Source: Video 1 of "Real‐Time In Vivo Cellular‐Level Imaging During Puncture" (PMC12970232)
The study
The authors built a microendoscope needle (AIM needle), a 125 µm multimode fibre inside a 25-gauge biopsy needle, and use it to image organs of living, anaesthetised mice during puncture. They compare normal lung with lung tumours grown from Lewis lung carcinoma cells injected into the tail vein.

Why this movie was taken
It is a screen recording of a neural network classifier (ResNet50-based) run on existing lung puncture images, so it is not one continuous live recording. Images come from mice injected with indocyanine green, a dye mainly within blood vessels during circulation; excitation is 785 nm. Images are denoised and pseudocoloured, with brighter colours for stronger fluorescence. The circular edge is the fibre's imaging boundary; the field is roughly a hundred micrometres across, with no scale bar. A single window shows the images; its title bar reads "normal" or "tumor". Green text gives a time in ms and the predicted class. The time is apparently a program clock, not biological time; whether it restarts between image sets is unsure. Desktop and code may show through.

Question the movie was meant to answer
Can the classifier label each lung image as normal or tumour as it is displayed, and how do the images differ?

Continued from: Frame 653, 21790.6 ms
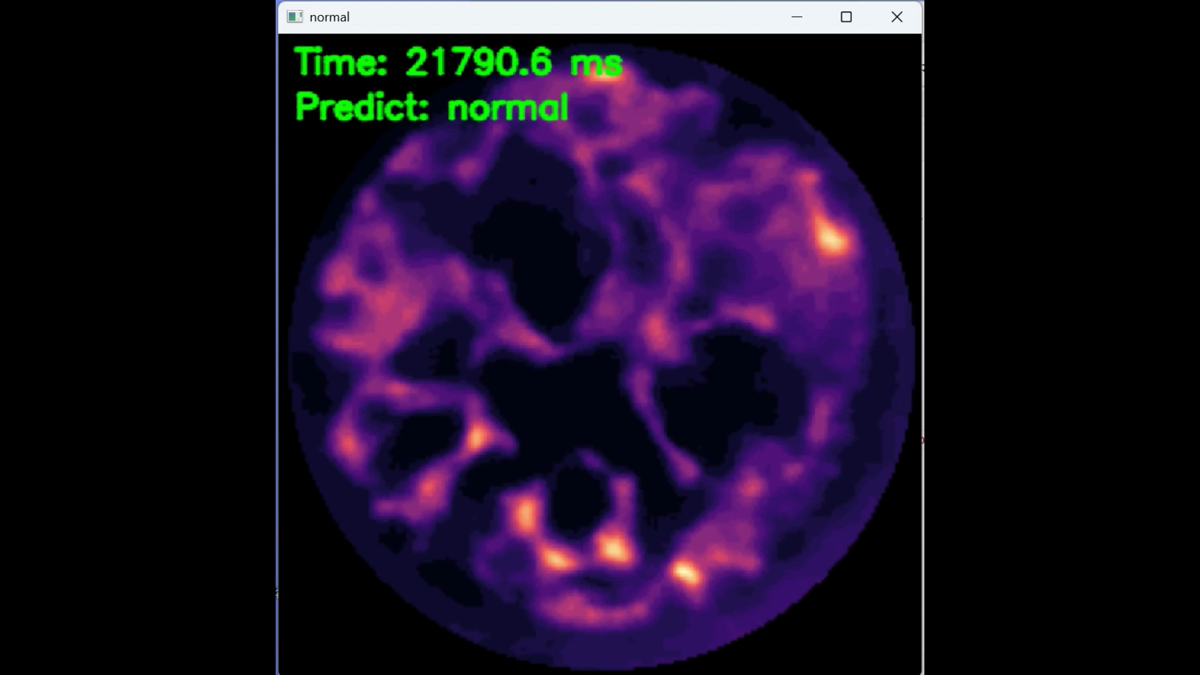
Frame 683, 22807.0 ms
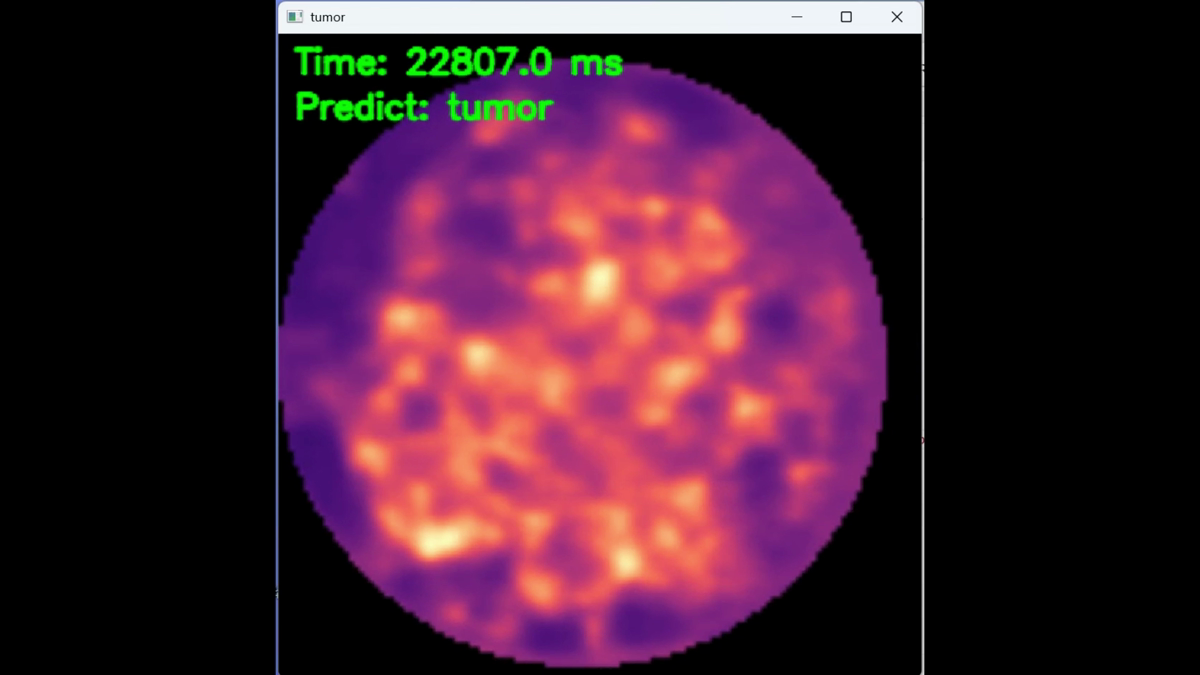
The tumour probably shows the same anchored vessel network in two states, with small, local changes in dye between its fixed points. After the normal lung, what is probably the spotted tumour site appears, holds still, then switches in one step to a second view that also stays still. The brightest spots, the paired spots and the marginal vessel keep their places in both.

Between them, the dye changes in opposite directions. A rounded dim region below the paired spots partly fills, while a strip beside it darkens. Nearby, separate patches become more linked around an unlabelled gap about 5-6 µm wide, if the field is about 100 µm. Uniform rescaling or added haze would not do this, and unlike several earlier changes at this site the pattern does not follow image rows. Capillaries at a slightly different depth, or blood cells displacing labelled plasma, could fit. The changes are small, though, mostly within 5% of the display range, so differences left by denoising two noisy images remain possible; the stills cannot separate these or show true order.

Predictions remain tumour in both views.

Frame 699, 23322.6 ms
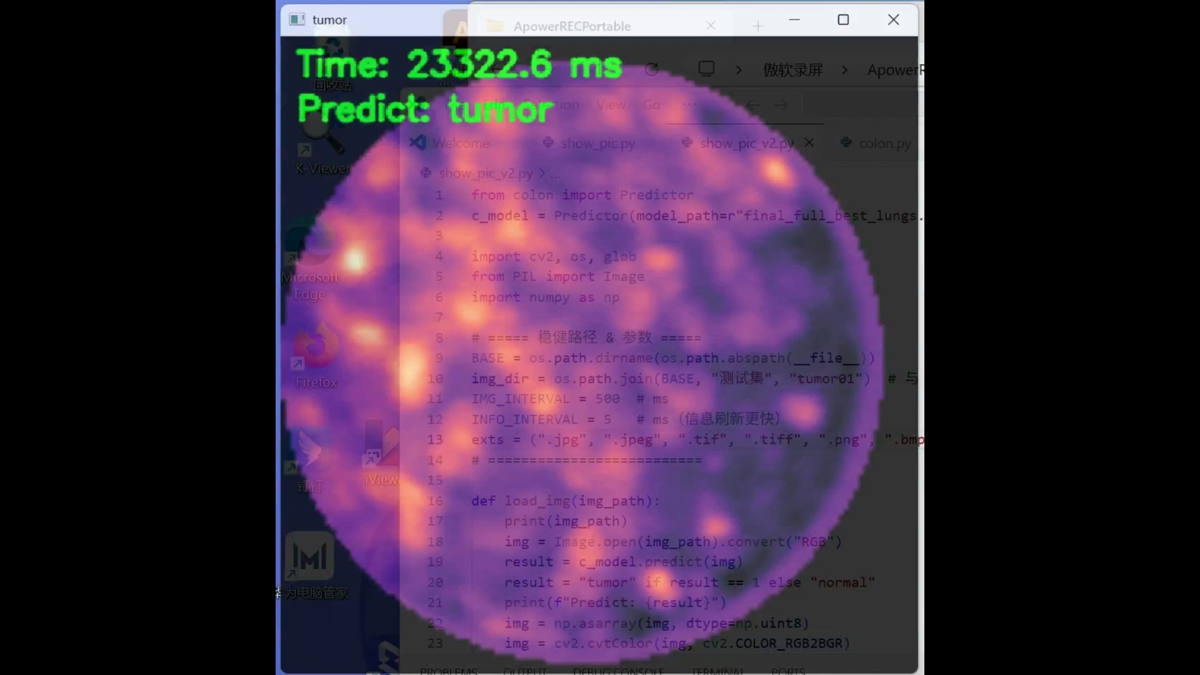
The tumour appears to carry blood unevenly, with a linked vessel network on one side and sparse filling on the other. The spotted site gives way in one step to the patchy site, which holds still and is the same image already shown at 2180.3 ms, so it adds no new test of the classifier. A beaded chain about 20 µm long, if the field is about 100 µm, joins other dye-filled strands, fitting a tortuous vessel crossing focus. Nearby, a faint V-shaped structure may be a capillary fork with less labelled plasma or lying deeper.

Toward the dim margin, round spots about 5-6 µm wide stand apart without visible walls. They could be vessels cut across or dye-laden cells; the darkness around them could be poorly perfused tumour or airspace. Weak fibre contact is less likely, because in the other views of this site the dim region moved with the tissue.

The final pallor is the window fading over desktop code, not dye leaking. That code sets a 500 ms image interval and names a test-set tumour folder, supporting stills shown on a program clock. Predictions stay tumour, but repeated sites limit how widely this agreement can be generalised.

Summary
The lung spreads blood thinly around air, and indocyanine green, bound to plasma proteins, mainly traces that blood. The recording shows 46 stills for about half a second each on a program clock, so no growth, flow rate or true sequence can be read.

Normal fields show dark spaces, probably alveoli, bordered by dye-filled septa: short capillary segments and forks at 195.3 ms, thin curved rims and a mottled, probably face-on wall at 5663.5 ms, connected airspaces at 7581.9 and 21790.6 ms. The last two fields are probably one neighbourhood displaced and deformed, linked by intermediate views (13423.9, 17220.3 ms). Tumour fields show crowded spots, strands and bands in diffuse signal, with few continuous rims: a patchy site at 11789.6 and 23322.6 ms, a spotted site at 3024.7 and 18871.4 ms. This probably reflects solid growth around irregular vessels.

Sites return altered, with landmarks recognisable (normal 14143.0, 18871.4 ms; tumour 4027.2 ms); breathing, needle movement or focus could explain this. The spotted tumour's haze swings (15676.6-17220.3, 20776.8 ms) partly follow image rows, suggesting drift during a line-by-line scan more than leakage.

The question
Partly. Predictions match the title for every still; three brief mismatches (1509.3, 12131.3, 19747.4 ms) are probably display lag. The best difference is large dark spaces joined by thin capillary borders in normal lung, against crowded patches without that framework in tumour; haze, isolated spots or voids alone do not separate them.

The evidence is narrow. The 20 normal stills come from probably five sites and the 26 tumour stills from probably three; four patchy images are each shown twice. Fibre framing also differs between the classes, and only normal stills, 12 of 20, have a flat, stepped background, so the network could use acquisition or processing differences. The paper's colon movie shows occasional normal labels in its tumour section.

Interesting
1. The patchy tumour slides as a block, by about 4.6, 2.5 and 4.6 µm along one line between views (866.5-5193.8 ms, 100 µm field), while normal airspaces deform. Solid tumour may be stiffer than lung. Low confidence, because intervals and forces are unknown; test with respiration-gated imaging at measured probe force.

2. The spotted tumour's linked strands around 5-10 µm gaps (11789.6 ms) resemble septal capillary mesh. Co-option of alveolar capillaries is common in human lung metastases (PMC5248628) and possible here. Low confidence; test with fluorescent tumour cells and endothelial and alveolar epithelial staining.

3. In normal lung, dye often concentrates where walls meet while adjoining walls are faint (2009.9, 12633.1 ms). Corner capillaries can stay open while inflation flattens septal ones (PMC10070844). Low to moderate confidence, because overlap in depth also brightens corners. Test by varying airway pressure during volumetric imaging of labelled plasma and endothelium.

